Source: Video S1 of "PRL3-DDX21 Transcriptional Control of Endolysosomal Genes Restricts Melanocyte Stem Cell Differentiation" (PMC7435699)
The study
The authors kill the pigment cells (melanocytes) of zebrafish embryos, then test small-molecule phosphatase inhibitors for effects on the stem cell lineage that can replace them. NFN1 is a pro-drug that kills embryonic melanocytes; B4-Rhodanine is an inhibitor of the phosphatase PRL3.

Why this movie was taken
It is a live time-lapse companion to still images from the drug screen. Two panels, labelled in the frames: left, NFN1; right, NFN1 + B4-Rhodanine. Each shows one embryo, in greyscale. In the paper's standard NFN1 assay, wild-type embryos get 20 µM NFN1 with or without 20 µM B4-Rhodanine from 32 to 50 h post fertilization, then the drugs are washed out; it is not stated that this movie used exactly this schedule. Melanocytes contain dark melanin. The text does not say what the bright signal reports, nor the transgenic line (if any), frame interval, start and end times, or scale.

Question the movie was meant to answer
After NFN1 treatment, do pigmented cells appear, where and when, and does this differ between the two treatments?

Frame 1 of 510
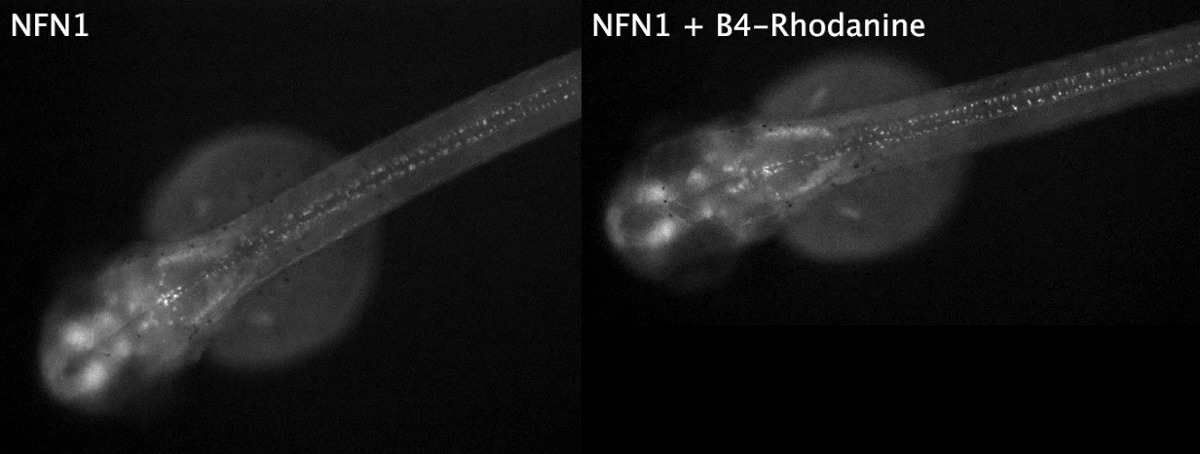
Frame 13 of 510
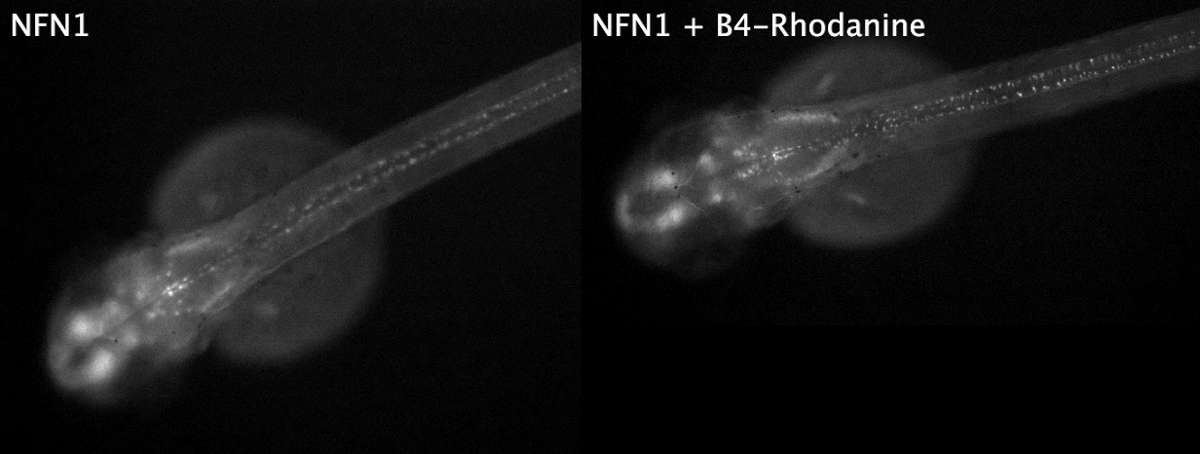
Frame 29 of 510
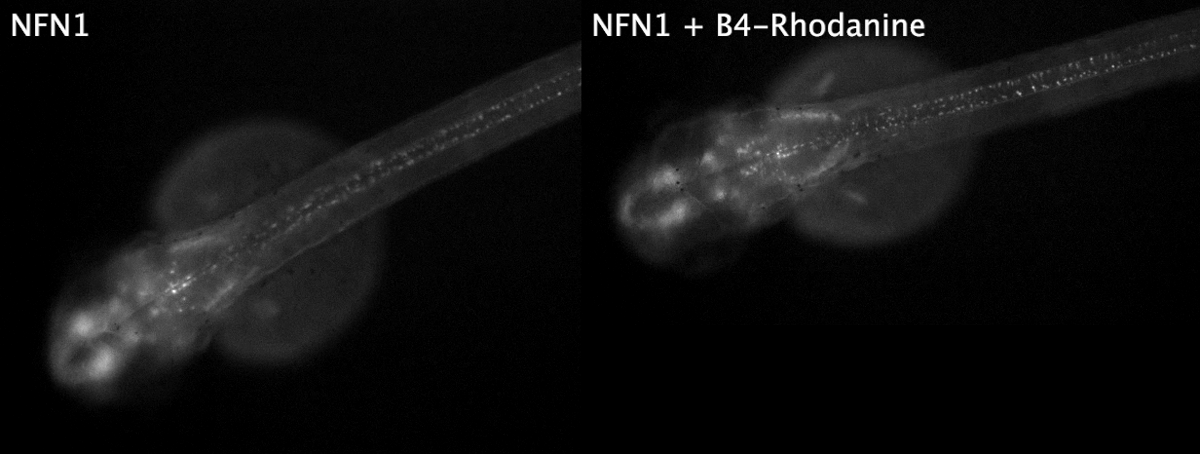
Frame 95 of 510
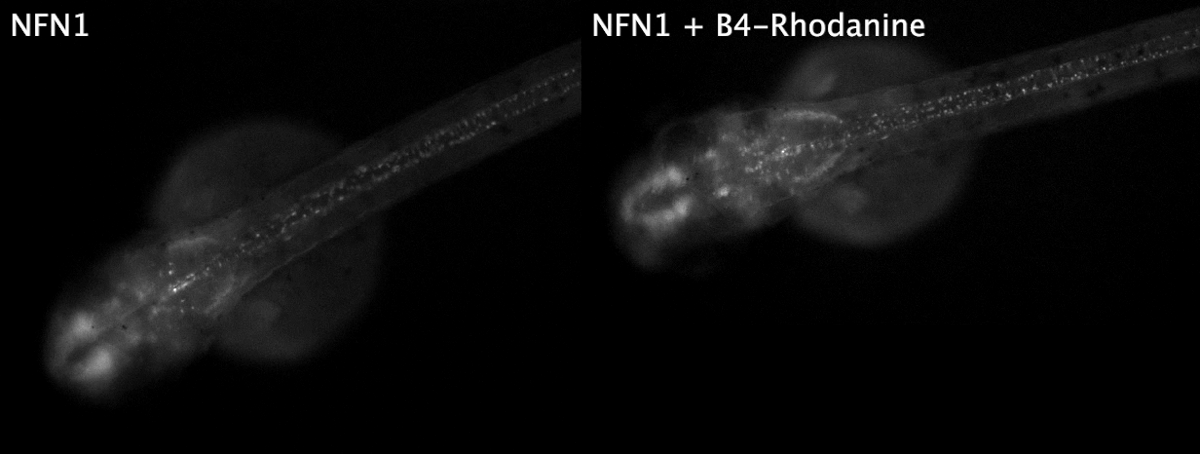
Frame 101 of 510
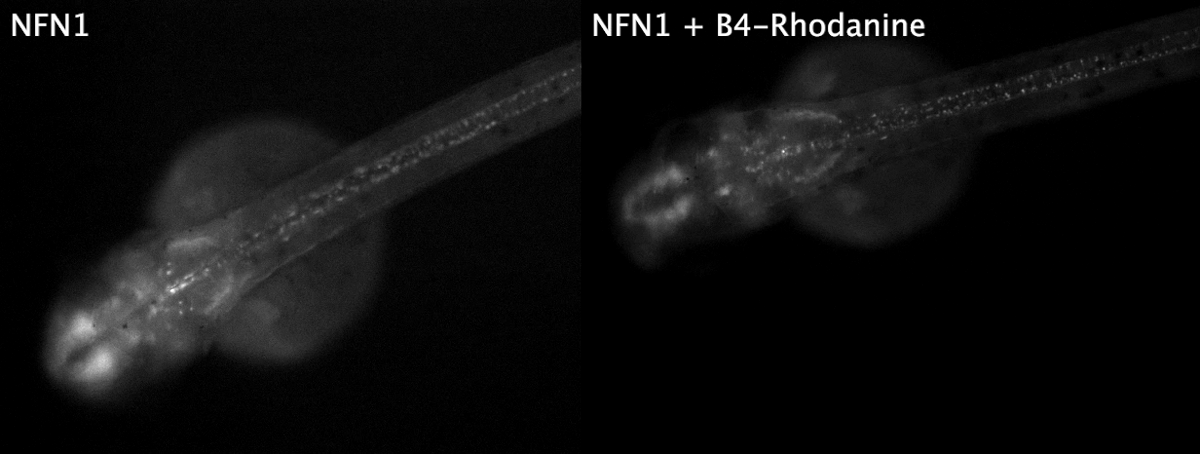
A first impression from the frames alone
A speck present from the start appears to become a branched melanocyte, suggesting recovery of a survivor. Seen: a small dark speck sits at this site in the first frames. A speck stays there through about frames 59 to 117, lengthens near frame 125, is star-shaped by frames 145 to 163, and later a large melanocyte occupies the site. Inference: at least one cell counted as replacement may already have held melanin at the start, as an injured survivor that recovered or an early differentiating cell. Alternatively a new cell arrived beneath a remnant or engulfed it. If survivors contribute, pigmented counts overstate stem cell output, and an inhibitor could act by aiding survival.

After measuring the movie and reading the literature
Melanocyte appears beside an old pigment speck
In one zebrafish embryo whose pigment cells had been killed, a tiny dark speck on the head seems to grow into a branched pigment cell, but a similar speck then separates and stays small, so a new cell arising beside a leftover fragment fits better than a survivor recovering, although the movie cannot prove it.

NFN1 kills embryonic zebrafish melanocytes, after which stem cells supply new ones. The authors use melanin in this movie as a lineage tracer and say pigment cells emerge de novo from deep tissue. A cell already holding melanin at the start would weaken that logic; the first reader proposed one such survivor.

First, what cannot be done: there is no pre-ablation label, death marker or macrophage marker, so which cell is which is untested. The case is one event in one embryo.

The speck is real. With repeated frames removed and the head registered, a midline dot is compact until about frame 82, elongated by 103-121, branched by 139-163, and replaced by a large melanocyte.

Continuity is not secure. The speck steps 4.0, 7.3 and 5.7 pixels over frames 82-91 while brain landmarks stay still, and a second faint dot lies beside it at 85-88. At 130-136 the object parts in two. The left part becomes the star-shaped melanocyte; the right part stays a small dot to frame 277. Its darkness is 4.0-5.4, against 5.85 +/- 0.52 for the earlier speck; the branching part reads 8.8, then 12.3. The simplest reading is old remnant plus added cell.

The other embryo helps. Three similar specks sit at the matching site. Two merge and separate at frames 91-97 without growth, and 0 of 3 was seen to become a melanocyte; one was lost from view, and identity of the remaining dot is uncertain across 232-238. In the NFN1 head, 1 of 6 dark bodies visible at frame 226 has a clear early speck at its site (by eye).

Evidence the other way: a neighbouring new melanocyte also starts as a compact dot and its site darkens slowly from 2.4 to 8.8, so a dot becoming a melanocyte is ordinary, and an early lightly pigmented precursor remains possible. The leftover dot is paler than the speck, a thin dark link joins it to the star at 145-163, and no unpigmented cell is seen arriving. The other embryo's dot reads darker after 238.

Leftover specks are expected, since NFN1 was described as leaving punctate and fragmented melanocytes. The source text read, Figures 1 and 2, Figure S1 and the legends do not discuss them.

I put a new melanocyte beside debris at about 58%, a recovered survivor at 15%, an early precursor at 14%. Nothing measured supports the inhibitor acting by survival. Photoconverted melanocytes with a macrophage reporter would decide.

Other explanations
(A) An injured survivor recovers and sheds a pigmented fragment. For: nearly continuous dark object, dark link at 145-163, growth begins at the speck. Against: no growth in size for about 80 frames, identity break at 82-94, 0 of 3 comparable specks grew. About 0.15. (B) An early differentiating progeny already lightly pigmented at frame 1. For: compact-dot stage in a neighbouring new melanocyte and slow darkening there; slight early rise in the speck. Against: that neighbour has no distinct speck before about 76, and an inert dot is left over here. About 0.14. (C) A new melanocyte meets or takes up a remnant carried by a motile cell such as a macrophage. For: motion independent of brain tissue in both embryos. Against: no marker; a dot remains outside. About 0.10. (D) Pure imaging artefact. Contrast persists through distinct registered images. About 0.03. Skin sliding over brain or focus change could also give the jumps; that weakens the identity argument without favouring survival.

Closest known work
Nearest: PMC3684953 (opened): the same drug makes melanocytes dendritic, punctate or fragmented in a dose-graded way, which explains leftover specks; no recovery after washout in the passages read. PMC7435699 (source, opened): same movie, de novo emergence; no speck analysis. PMC3116864 (opened in part): clonal GFP labelling with 4-HA ablation; 31.1% of clones had labelled direct-developing melanocytes but no labelled regeneration melanocytes, which argues against frequent survivors in that different drug and stage. PMC2699538 (opened in part): MoTP regeneration; no survivor recovery found. PMC9188749 and PMC10139689 (opened in part): progenitor-based regeneration; no speck-to-melanocyte case found. Left as new: only a caution that debris and new cell can overlap in one movie.

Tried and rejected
A check: strict 6-sigma detector rejected; structural brightness inflated its noise and it missed visible specks. A check local motion by phase correlation rejected: it failed the injected-shift control and was replaced by template matching, which passed. A check registration used the same frame-to-frame method; a check shows residual landmark motion up to 3 px before frame 13 and 0-2 px later, so only larger jumps from frame 16 on are used. The second NFN1 speck near the forebrain is noisy (0.6-3.0) and not relied on. An earlier statement that the neighbouring melanocyte rises from undetectable was withdrawn after a check. Searches: checks.

